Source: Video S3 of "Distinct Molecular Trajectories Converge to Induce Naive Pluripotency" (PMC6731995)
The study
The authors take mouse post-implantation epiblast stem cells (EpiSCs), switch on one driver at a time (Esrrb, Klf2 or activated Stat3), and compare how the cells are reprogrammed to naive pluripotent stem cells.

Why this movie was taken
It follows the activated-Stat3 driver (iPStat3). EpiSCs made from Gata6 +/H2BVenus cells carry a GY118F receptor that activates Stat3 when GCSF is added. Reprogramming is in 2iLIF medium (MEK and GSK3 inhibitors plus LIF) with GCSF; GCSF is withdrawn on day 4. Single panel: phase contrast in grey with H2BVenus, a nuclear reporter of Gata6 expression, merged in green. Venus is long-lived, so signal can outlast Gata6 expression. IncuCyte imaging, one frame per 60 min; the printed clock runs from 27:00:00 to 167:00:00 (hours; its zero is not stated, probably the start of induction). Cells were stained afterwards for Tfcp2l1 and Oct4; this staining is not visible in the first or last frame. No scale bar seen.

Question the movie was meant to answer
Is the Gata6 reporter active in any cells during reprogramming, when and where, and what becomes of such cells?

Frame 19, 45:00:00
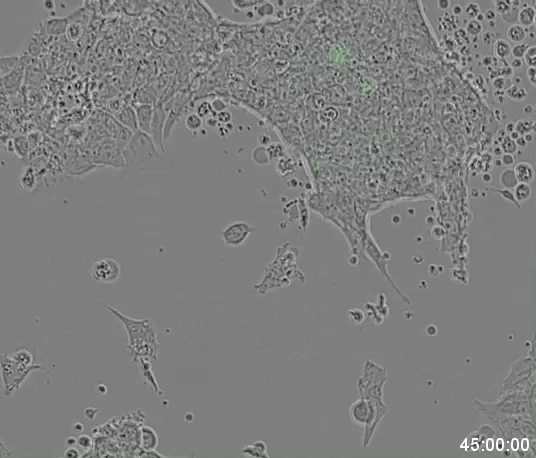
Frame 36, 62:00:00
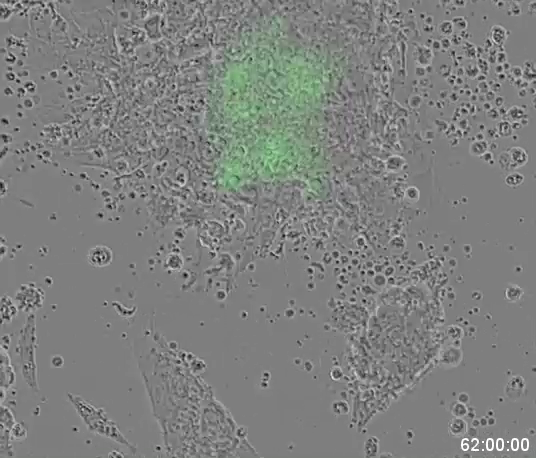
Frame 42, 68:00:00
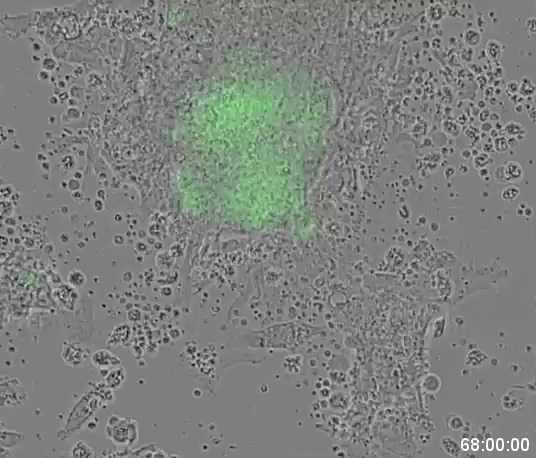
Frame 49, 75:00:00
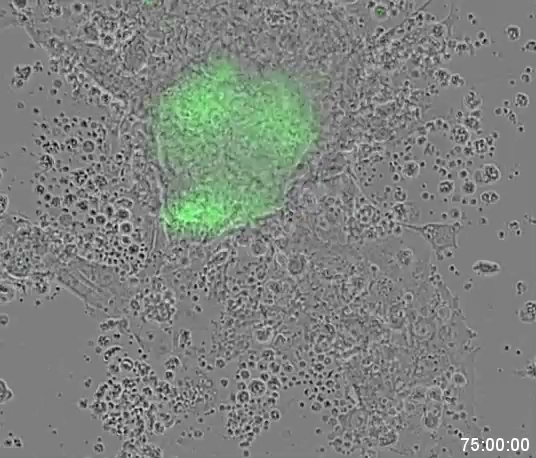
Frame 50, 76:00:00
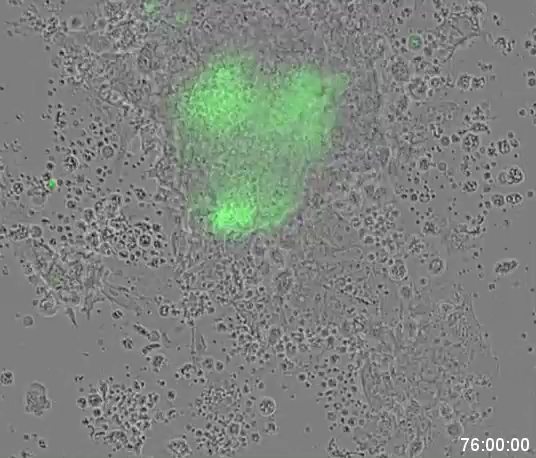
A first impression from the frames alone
Gata6 turns on as one contiguous territory by neighbour recruitment, not as scattered single cells. Seen: a few foci at 44-45 h brighten to 51-55 h, weaker signal fills the space between and around them by 59 h, and by 62 h one continuous domain occupies the sheet interior while its periphery stays low. Established: in blastocysts Gata6-high cells arise intermixed with Nanog-high cells, and ERK inhibition disfavours Gata6. Inference: here MEK is inhibited, yet Gata6 spreads as a community-like patch. A local cue, crowding or shared lineage state may recruit neighbours, or a pre-patterned clone may activate with staggered delay. An ERK-independent Gata6 territory is not predicted by the background.

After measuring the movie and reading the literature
Gata6 patch fills in from several starts
In the one colony filmed, a Gata6 reporter lights up at several separate points in one region of the cell sheet and the gaps then fill within hours; the movie cannot show whether lit cells switch on the cells beside them.

Part of the observation holds; the mechanism cannot be tested here. In the single sheet filmed, the Gata6 reporter is absent at 42 h, shows one focus at 44 h, two or three by 46 h in two groups about 65 px apart, and one connected patch at 62 h. From 51 to 62 h the lit area rises about eightfold without brighter peaks; afterwards the patch mainly brightens.

'Contiguous, not scattered single cells' is too strong. The paper's sharper snapshot at 60 h shows dots and clumps with dark gaps where the movie shows a smear; at 86 h both show a solid patch. A simulated half-positive mixture also looks connected, and one field stained at day 2.5 has Nanog+ nuclei with and without Gata6 side by side. So the data fit scattered starts that become a solid patch.

Neighbour recruitment needs tracked nuclei, which this movie cannot give. The indirect tests disagree. Towards recruitment: new signal lies nearer lit pixels than chance within the footprint in 7 of 9 hourly steps, signal always falls away from the brightest focus, and bright signal widens with time; blur and any smooth pattern would give the first two. Away from it: foci cluster against the sheet in 6 of 6 frames but not beyond the later footprint in any of 54 overlapping combinations, and signal 60-80 px from the brightest focus rises more in fold than close to it in 16 of 16 comparisons, though more in absolute terms in only 11. Simulated spread from one seed does not match; spread from four seeds overlaps the data.

I favour staggered onset in an already competent group, at about 60%. Venus+ cells at day 2.5 express more Oct4, Nanog and Rex1 than Venus- cells, so the patch is plausibly the part of the sheet that is reprogramming. Clone or position is untested.

The paper prints these stages, says Gata6+ cells emerge on days 2-3 in this MEK-inhibited medium, and reads the state as early-ICM-like. Blastocyst cells with like GATA6 levels already group together, and a T reporter forms a connected domain in the iKlf2 movie. A grouped Gata6 patch is therefore not surprising. What is left is the hourly order of onset in one colony, a small addition.

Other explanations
1. Recruitment from one origin, about 3%: rendered simulations give median mean pair distances of 32-41 px (95th percentile up to 72 px or less in the sizes run) against 75-100 px observed, and starts are separate. Only this simple model is excluded.
2. Local recruitment from several seeds, about 20%: four-seed simulations give pair distances of about 70-77 px (range 43-104), overlapping the data; onset adjacency fits. Against: fewer peaks (3-6 simulated, 5-9 seen) and a greater fold rise far from the brightest focus (16 of 16). Not excluded.
3. Division, convergence and thickening of the first positive cells as main cause, about 10%: area rises about 8-fold in 11 h, too fast for division alone at a 10-12 h cycle (general knowledge), but movement and depth are unmeasured.
4. Display, blur and codec creating most of the fill-in, about 7%: Fig 4F shows the movie smears gaps at 60 h; but the solid patch at 86 h is in the print too.

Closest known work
PMC6731995 (opened): same movie and snapshots; onset order not analysed.
PMC7228118 (opened, passages), nearest outside result: in early mouse blastocysts GATA6 level correlates with that of neighbours, and double-positive cells mostly neighbour double-positive cells. Same: Gata6 cells group together in an early-ICM state. Differs: fixed embryos, no onset kinetics, no reprogramming.
PMC6341222 (opened, passages): clustering of like fates in ICM organoids and mid/late blastocysts.
PMC8602943 (opened, passages): FGF4 couples nearest and second-nearest ESC neighbours; PrE- and Epi-like cells mixed at 16-24 h, clustered at 40 h; PD03 silences the PrE reporter. Differs: ERK dependent.
PMC5612930 (opened, passages): GATA6+ cells are still seen after 2-6 h of FGF/ERK inhibition from E3.25 and gone by 8 h. It does not show days-long ERK-independent Gata6.
PMC10874857 (opened, passages): SOX2/GATA6 double-positive ESCs, not significantly supported in steady 2iLIF.
PMC3459098 (opened, no match for Gata6).
Left as new: only the hourly order of onset in one reprogramming colony.

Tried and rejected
Phase-texture registration: correlations 0.10-0.28, unusable. First contagion control, with every cell a resolved peak, was too generous; replaced by rendered simulations. A ring comparison from 53 to 60 h alone looked strong, but over 16 start/end pairs the absolute difference holds in only 11; withdrawn as proof. Fixed radius of signal: fails at higher thresholds; withdrawn. Connectivity as evidence against a mixture: rejected. A check failed on a missing module.

